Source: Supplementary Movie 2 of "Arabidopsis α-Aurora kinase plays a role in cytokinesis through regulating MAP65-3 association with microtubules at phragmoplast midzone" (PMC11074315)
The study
The authors ask whether α-Aurora (AUR1 and AUR2), a kinase known from the mitotic spindle, also has a role in cytokinesis in Arabidopsis thaliana. In plants, a microtubule-based structure called the phragmoplast builds the new cell plate between the daughter cells. They compare wild-type plants with the aur1 aur2 double mutant, in which α-Aurora function is reduced but not abolished.

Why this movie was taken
It is the mutant half of a pair; Supplementary Movie 1 shows wild type. Live root meristem cells of a 5-day-old aur1 aur2 seedling express GFP-TUB6, a tubulin fusion that marks microtubules (bright in this single greyscale panel). The dividing cell is near the centre, with neighbouring cells around it; filming of such cells began at about late telophase. Confocal imaging; the printed clock reads min:s, from 00:00 to 34:40, 105 frames, about 20 s apart. No scale bar is visible in the frames seen.

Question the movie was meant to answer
How does the microtubule array of a dividing cell behave over time when α-Aurora function is reduced?

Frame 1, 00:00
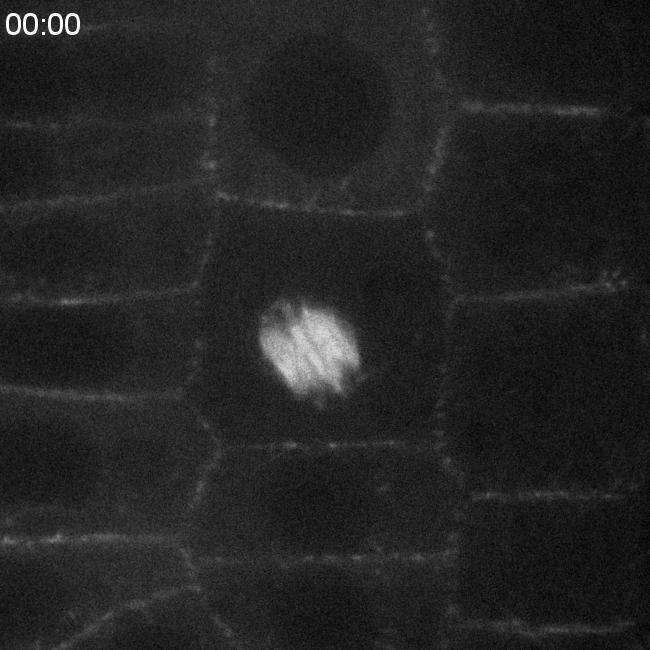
A root meristem cell is dividing among interphase neighbours, which keep sparse GFP-TUB6-labelled microtubules along their cortex and exclude tubulin from their round nuclei. In plant cytokinesis, the spindle remnant normally gives way to a phragmoplast, two opposed sets of microtubules that guide vesicles to the midzone, where they fuse into a cell plate. The array then expands outward, as microtubules are lost behind the plate and nucleated at its leading edge, until the plate meets the parental wall. α-Aurora phosphorylates spindle and midzone microtubule-associated proteins, so the test is whether lowering its activity changes how this array forms, turns over, expands or is oriented.

At present the cell has gathered most of its polymer into one compact, dense array well short of the side walls, and its cytoplasm is darker than that of the cell above, probably because soluble tubulin has been drawn into the array. The bundles run obliquely to the cell's end walls. Neither reforming nuclei nor a clear midzone gap across the bundles can be made out, so this is probably a late spindle turning into an early phragmoplast; the thin dark stripes could be gaps between bundles or a tilted midzone. Without the wild-type movie, the tilt cannot yet be attributed to the mutation.

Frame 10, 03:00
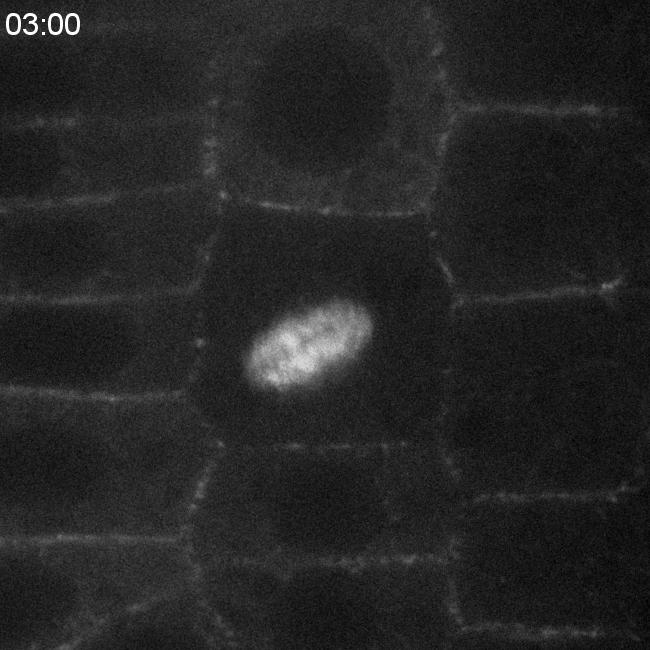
The cell is remodelling its late-spindle array into an early, disc-like phragmoplast. Within about the first minute and a half, the ragged outer ends of the bundles disappear, probably because microtubules depolymerise on the side facing the daughter nuclei. The array then shortens along its bundles and widens across them into an ellipse spanning roughly half the cell's width. This probably combines polymer loss at the distal ends with nucleation or lateral sliding at the rim, which GFP-TUB6 alone cannot separate.

A faint, broken darker line appears along the new long axis, consistent with a forming midzone, though it is not a clean gap. The earlier dark stripes ran parallel to the bundles, so they were probably gaps between bundles rather than a tilted midzone.

So with α-Aurora reduced, the array still compacts and begins to widen. Its equator remains about 25–30° off the end walls, a tilt apparently inherited from the spindle and not corrected so far.

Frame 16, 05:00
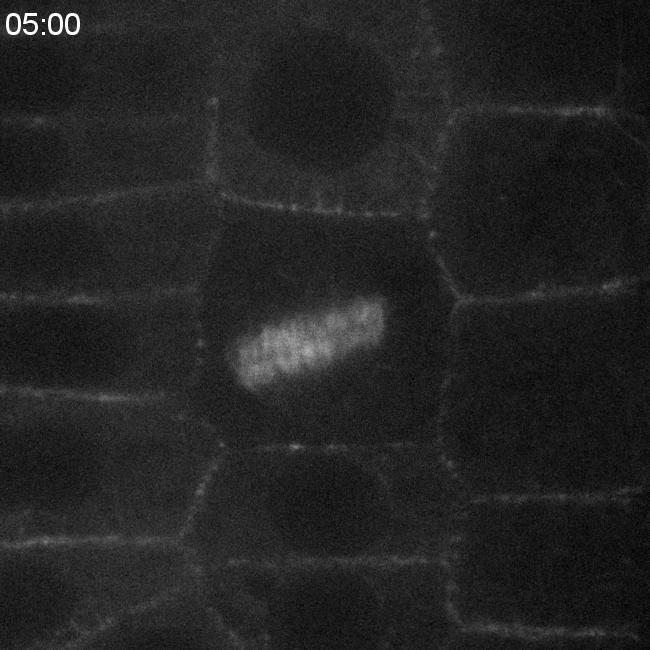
The phragmoplast is now expanding as a solid disc, with its microtubules organising into short, parallel bundles. Both rims advance by similar amounts and fairly steadily, taking the array from roughly half to about 60% of the cell's width, while it thins only slightly along its bundles, by roughly a tenth to a fifth, and its rounded ends become squared off. New polymer is probably being nucleated at the rim as distal ends depolymerise. GFP-TUB6 also dims across the array while neighbouring cortical microtubules hold their signal, so lower polymer density is more likely than bleaching alone.

The centre has not yet cleared, and the midzone is still only a faint, broken line. Microtubule loss behind a maturing plate is therefore not yet visible, and plate formation cannot be judged without a membrane marker.

The equator's tilt eases slightly, to about 20°, which may be the start of a correction or just the clearer outline of a flatter disc. One rim remains closer to its side wall. Reduced α-Aurora activity therefore still permits early expansion on both sides.

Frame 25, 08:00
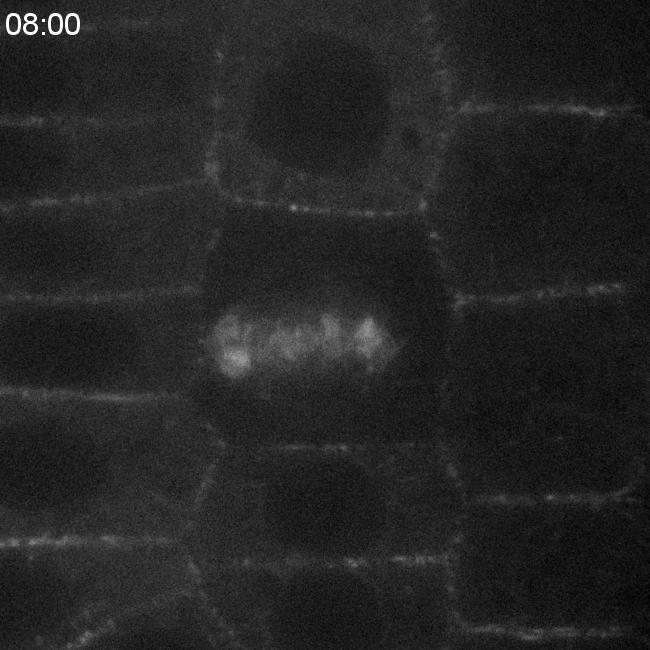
The phragmoplast is swinging into line with the end walls while beginning to change from a solid disc toward a ring. Its tilt falls from about 20° to about 5°, mostly within the first two minutes, with the two rims moving in opposite directions. The easing noted at 05:00 therefore now looks like the start of a real correction. In other Arabidopsis cells the division-site proteins POK1, POK2 and TAN1 guide the phragmoplast (PMC9614452), and in moss and tobacco actin with myosin VIII helps (PMC4171706); similar guidance probably acts here, so reduced α-Aurora activity does not prevent reorientation in this cell.

Expansion has become one-sided. The array reaches about 70% of the cell's width, and nearly all the gain comes from the rim that was already nearer its side wall, which has almost reached it. The other rim makes no net advance in these three minutes and still has about a quarter of the width to cross; part of this difference could come from the rotation itself. From about 07:00, GFP-TUB6 dims in the middle and gathers into bright clumps near both rims, consistent with microtubule loss behind a maturing plate. Clearing is incomplete, as uneven bundles still span the centre.

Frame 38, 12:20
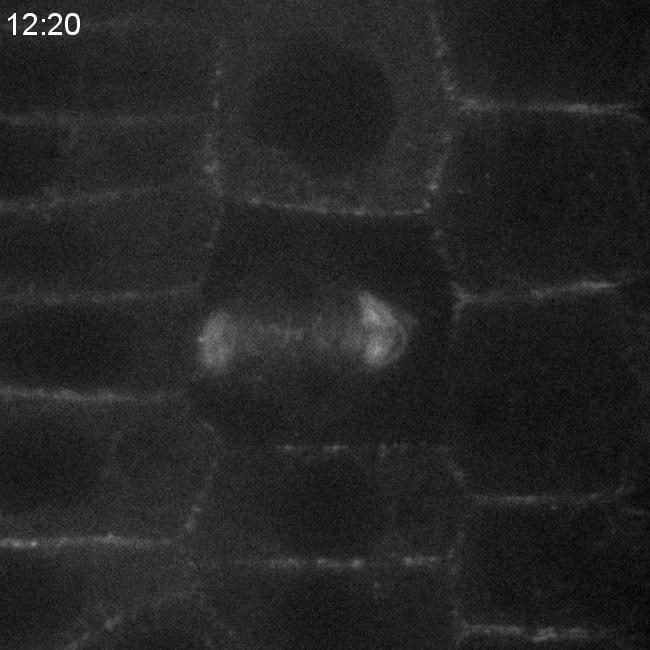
The phragmoplast has become ring-like, seen in section as two dense rims flanking a depleted centre. The coarse bundles still spanning the centre at 08:00 thin out, mostly by 11:00, while GFP-TUB6 concentrates at the rims. Polymer is therefore lost behind the maturing plate and kept or renewed at the leading zone. A faint haze with short bundles remains, either incompletely depolymerised microtubules or parts of the ring out of focus.

Daughter nuclei are re-forming at the same time. A small, tubulin-poor area becomes visible on each side of the plate, first beside one face at about 08:00–09:00 and then beside the other, each bordered by brighter cytoplasm.

The two rims progress differently. The near rim reaches its side wall by about 12:20. The free rim advances briskly for about two minutes after 08:00, on a front of splayed, curved fibres, then stalls from about 10:00 with its dense part a little over one-fifth of the cell's width from the wall. During the stall its fibres gather into a compact block, then an arrowhead whose two arms converge toward the wall.

In other work, Aurora phosphorylates the crosslinker MAP65-1 (PMC6421500), and MAP65-1 bundling limits microtubule depolymerisation in vitro (PMC3578873). Over-stable bundles could thus explain both the stall and the residual central polymer. In the paired wild-type cell, both rims kept advancing and the centre cleared by about 10:20. Alignment with the end walls is maintained.

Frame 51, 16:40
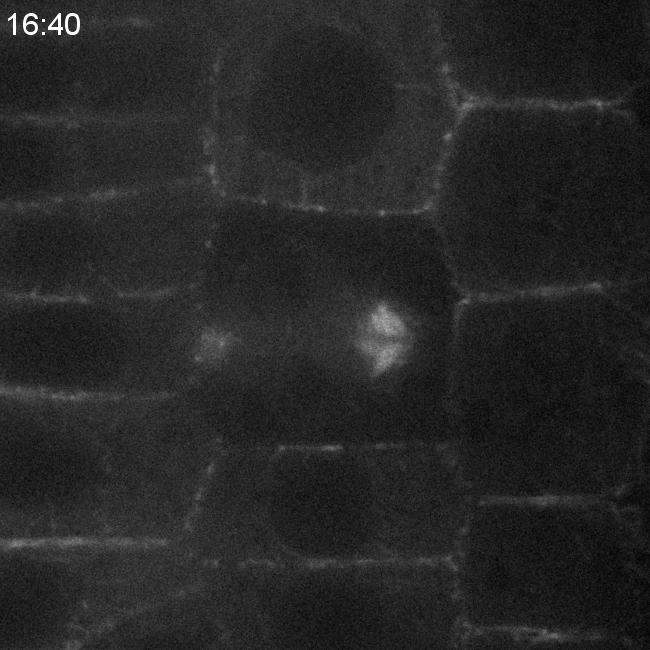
The phragmoplast is being dismantled where it has reached the side wall but kept intact at its free rim, so its two sides now behave independently. The short bundles across the centre are lost by about 14:40. Over the same period the wall-side rim shrinks from a dense block to a dim patch, then lingers. The plate has probably attached there, locally triggering depolymerisation, although a membrane marker would be needed to show this. In other Arabidopsis root cells the plate also attaches at one side before the other while the phragmoplast persists at the unattached edge (PMC10355833), so one-sided attachment is not in itself abnormal.

The free rim stays dense. It stalls until about 13:20, then creeps forward as a whole, its inner edge following, by only about 3% of the cell's width by 16:40, leaving about one-fifth uncrossed. Fine fibres reach ahead of it toward the wall until about 15:20, then fade. Meanwhile its bundles resolve into two opposed sets flanking a sharp dark midzone, the clearest bipolar organisation so far.

Central clearing weakens my suggestion of generally over-stable bundles. Renewal at the leading edge has slowed rather than failed. The tubulin-poor areas on both sides of the plate enlarge, so nuclear re-formation continues while the plate is still incomplete.

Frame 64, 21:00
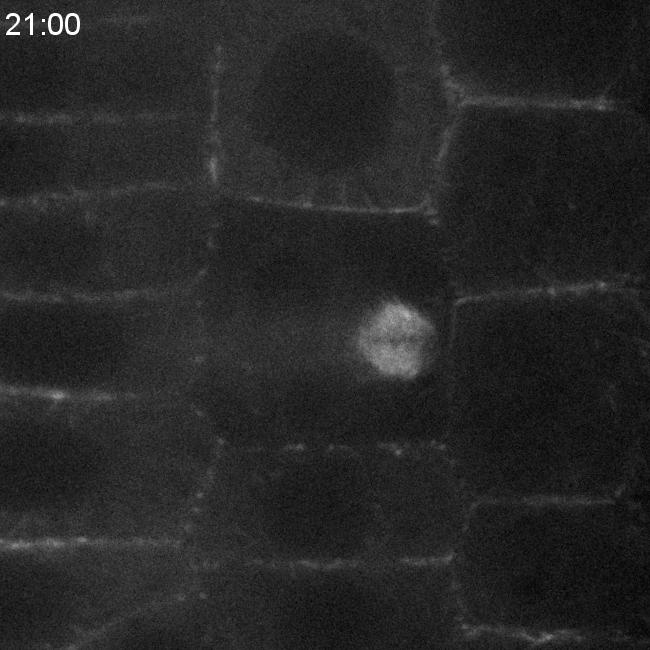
The phragmoplast has picked up speed at the free rim while holding on to the microtubules behind it, so the remaining array broadens instead of simply moving forward. The front advances fairly steadily at nearly 2% of the cell's width per minute, more than twice its rate over the previous three minutes, with curved fibres splaying ahead around 19:40–20:20. This cuts the gap ahead of its dense part from about one-fifth to one-eighth of the cell's width. The inner edge hardly moves, and the array becomes nearly half as wide again without shortening along its bundles. Its dark midzone line persists, with only brief softening. Meanwhile the wall-side remnant vanishes by about 19:00, completing dismantling there some six to seven minutes after that rim reached its wall.

Renewal at the leading edge is therefore intact. What lags now is removal at the trailing edge, which revives the possibility of over-stable, MAP65-crosslinked bundles at this rim, though the centre did clear. Alternatively, as the ring closes on its last wall, arcs from other depths may be entering this section. The daughter nuclei continue to enlarge as tubulin-poor areas on either side of the plate.

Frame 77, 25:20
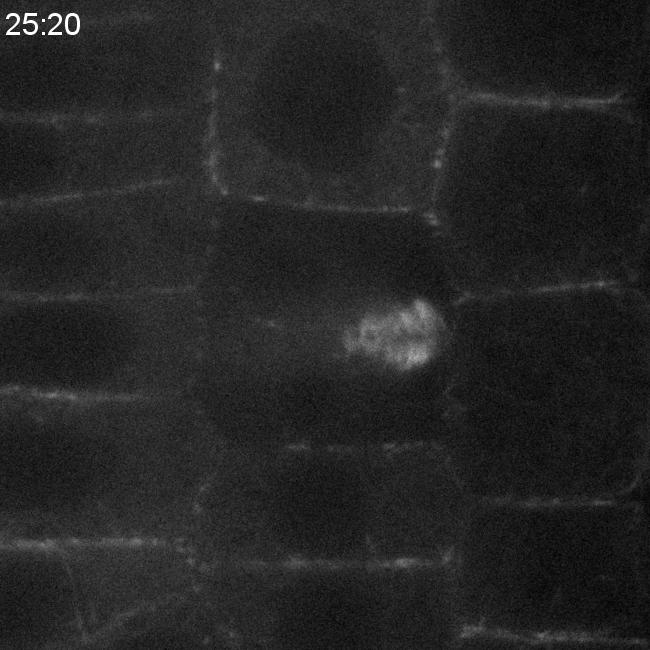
The phragmoplast is creeping over its last stretch to the side wall while microtubules reappear behind it, in cytoplasm that had already cleared. The front keeps advancing, a little more slowly than before, cutting the gap ahead of its dense part from about one-eighth to one-thirteenth of the cell's width; contact is not yet made. Its leading part stays dense and broad, with the dark midzone line still running through it. Behind it the trailing edge begins to extend by about 21:40, and from 23:20 a dimmer tail with shorter bundles lengthens toward the cell centre, making the array wedge-shaped. In this tail the bundles are coarse and irregular and no continuous midzone can be followed.

Slow removal at the trailing edge, suggested at 21:00, cannot by itself explain an inner edge that moves backward. Either new microtubules are assembling along the plate behind the front, or the section now grazes an arc of the ring still expanding at another depth. The tapered tail and the shifting cortical pattern of neighbouring cells favour the second, so this is probably incomplete expansion in depth rather than regrowth. In the paired wild-type cell a haze of microtubules also reappeared behind one rim as the neighbouring cells shifted in the section. Single-plane GFP-TUB6 cannot settle it.

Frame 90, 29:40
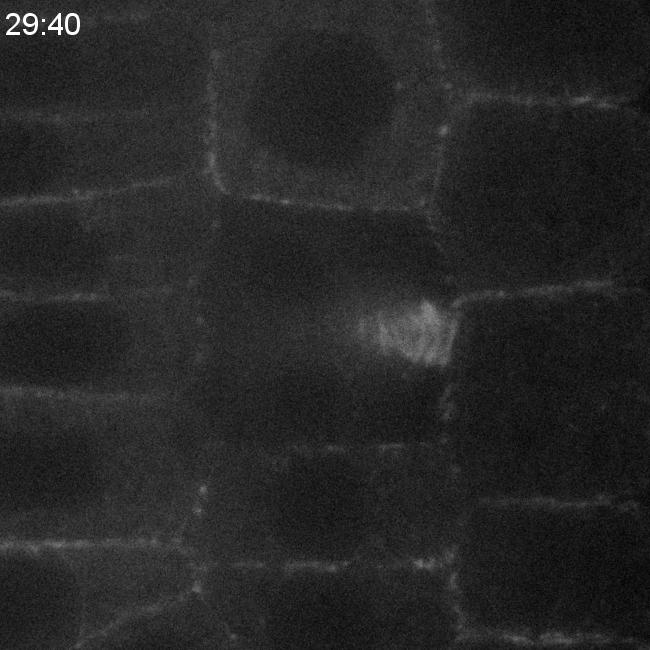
The phragmoplast has completed its crossing in this section: its remaining rim closes the last gap between about 28:20 and 29:00 and is pressed flat against the side wall by 29:40, some 16 minutes or more after the opposite rim reached its wall. With α-Aurora reduced, expansion can therefore finish here, though very unevenly. In the paired wild-type cell the second rim arrived only about five minutes after the first, at about 15:00. But an α-Aurora-competent map65-3 cell rescued with MAP65-3-GFP showed an even longer lag, and a second aur1 aur2 cell expanded almost evenly, so lopsided arrival is not a reliable mark of the mutation.

The tail noted at 25:20 frays around 26:40, then dims and retreats toward the wall, so clearing behind the front has resumed or an out-of-depth arc is leaving the section. GFP-TUB6 also weakens in the dense leading part, but long bundles persist, so dismantling is far from complete. The dark midzone, visible between two dense blocks at 26:00, is crossed by seemingly continuous bundles at 29:40; these could be interdigitated microtubules or an obliquely cut ring.

The daughter nuclei, tubulin-poor and far larger than when they first appeared, remain faint on either side of the plate. Spots of cortical polymer appear along the adjoining wall, though focal drift could contribute.

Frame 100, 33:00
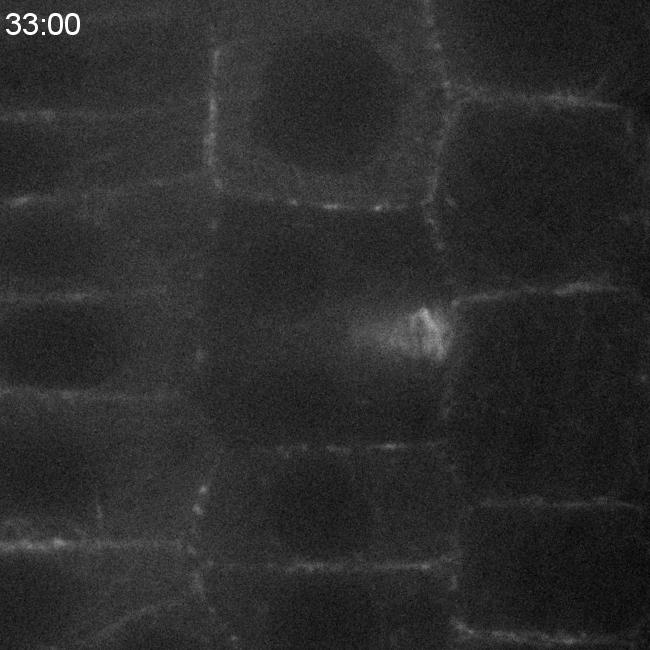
The phragmoplast is being reorganised at the second side wall but has lost little of its polymer. GFP-TUB6-labelled bundles hold as a broad, orderly wedge until about 30:40 and weaken by 31:20. By 32:00–32:20 they give way to an irregular cluster and a few bright, curved bundles, and the densest zone becomes roughly half as broad. Yet the signal of the whole rim falls by only about a tenth from its level at 29:40, so this looks more like thinning of the wedge and gathering of the remainder into fewer, brighter bundles than like wholesale collapse. The bundle lying flush with the wall also disappears, leaving a narrow, dim strip there. The blurred haze toward the cell centre suggests that part of the ring persists at another depth.

The surviving bundles no longer form two clear opposed sets, so the bipolar array is breaking down, or the section cuts it obliquely. About four minutes after this rim reached its wall most of its signal remains, whereas the opposite rim had lost roughly a third of its signal and most of its dense core by the same stage. Final disassembly is therefore slower on the late side in this section, although tilt of the ring or focal drift could contribute. Cortical microtubules have not visibly formed along the new plate.

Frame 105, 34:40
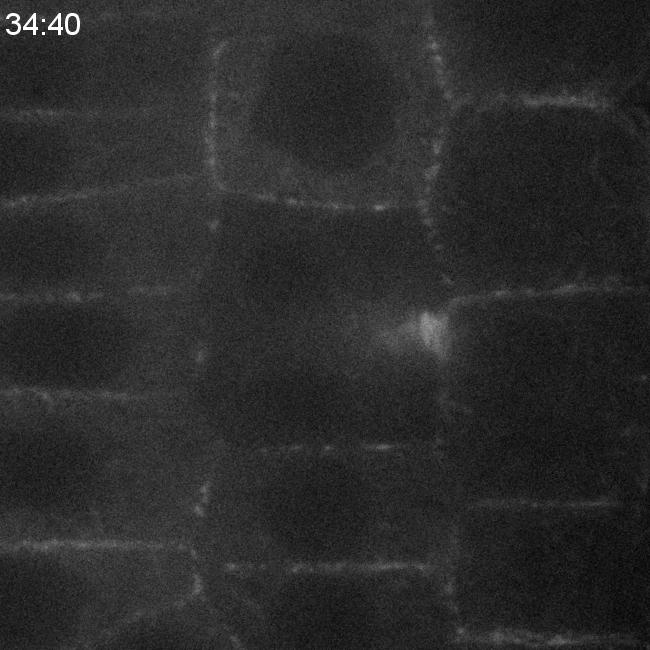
The phragmoplast keeps shrinking at the second side wall, and the movie ends before dismantling is complete. Around 33:40 the irregular cluster of curved bundles becomes a compact block of short, roughly parallel bundles beside the wall, and its dense area drops by nearly half within about a minute; the block then persists with little change. Behind it, the tail dims and becomes a diffuse haze, so polymer is probably lost mainly on the trailing side, while some haze may come from part of the ring at another depth. No clear midzone returns.

Five minutes after this rim was pressed against its wall, about three-quarters of its signal is still there. The first rim had fallen to about 40% after a similar time and was gone within six to seven minutes, so the late side is clearing more slowly. In the paired wild-type cell, the later rim was almost gone six minutes after contact. Daughter nuclei remain faint, and no cortical array has visibly formed along the new plate.

With α-Aurora reduced, this cell therefore corrects its tilt and completes expansion in this section. Its halting advance and slow clearing at the late rim differ from the paired wild-type cell, but an α-Aurora-competent cell rescued with MAP65-3-GFP also kept microtubules at a rim beside its wall for more than ten minutes, so neither can be assigned to the mutation from single cells.

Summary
A plant cell divides by building a cell plate at the midzone of the phragmoplast, whose microtubules are renewed at the rim and lost behind the plate. In this aur1 aur2 cell, a compact, tilted late-spindle array became a disc-like phragmoplast by 03:00 and expanded at both rims. Its tilt of about 25–30° fell to about 5° by 08:00. The centre then thinned, leaving two dense rims in section by 12:20, while daughter nuclei became visible from about 08:00–09:00 and enlarged thereafter.

From 05:00 the sides separated in behaviour. The nearer rim reached its wall by about 12:20 and was gone by 19:00. The free rim stalled from about 10:00 to 13:20, crept forward until 16:40, then advanced at roughly 1.4–2% of the cell's width per minute and closed the last gap between 28:20 and 29:00. A tail of microtubules extended behind it, clearest from 23:20, then retreated. The late rim narrowed into a few bright bundles by 32:20, but about three-quarters of its signal persisted at 34:40.

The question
With α-Aurora function reduced, the array forms, widens, realigns, clears its centre and finally crosses the cell in this section (00:00, 08:00, 16:40, 29:40). In the paired wild-type cell, starting from a similar stage, the centre cleared by about 10:20 rather than 14:40, the second rim arrived at about 15:00 rather than 28:40, and both rims were nearly gone by 21:00. This mutant cell therefore expands and clears more slowly than its pair, although the two cells may differ in size and in depth of section.

Lopsidedness is a poor marker of the mutation. In the study's two-colour movies, an α-Aurora-competent map65-3 cell rescued with MAP65-3-GFP expanded very unevenly, its two rims arriving over twenty minutes apart, while a second aur1 aur2 cell expanded almost evenly. Slow expansion and turnover would fit over-stable, MAP65-crosslinked bundles, but GFP-TUB6 alone measures neither phosphorylation nor turnover, single cells cannot fix the rate, and a single plane may miss parts of the ring.

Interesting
1. The phragmoplast corrected its tilt mainly between 05:00 and 07:00, before its free rim neared a wall. The rescued control also levelled a tilted array, so this guidance probably survives reduced α-Aurora activity. I am fairly confident of the rotation, though not of its cause. Imaging a division-site marker such as POK1 or TAN1 with tubulin, with and without actin drugs, would test it.

2. The free rim stalled just before and as the opposite rim attached, then sped up while that rim was dismantled (10:00–21:00). Control could be local, or tubulin released from the attached side could feed the free rim. In other root cells, one-sided attachment also precedes completion (PMC10355833). Confidence is moderate for independence and low for a causal link. Volumetric imaging with a plate marker such as KNOLLE, and laser ablation of one rim, could separate these.

3. What lingers behind the rims may be the crosslinker more than the microtubules. In the second aur1 aur2 cell, MAP65-3-GFP stayed along the middle of the plate after tubulin had cleared there, whereas in the rescued control it largely left the middle. Confidence is moderate, with one cell of each. Measuring the ratio of MAP65-3 to tubulin behind the front in many cells, with phospho-mutant MAP65-3, would test it.

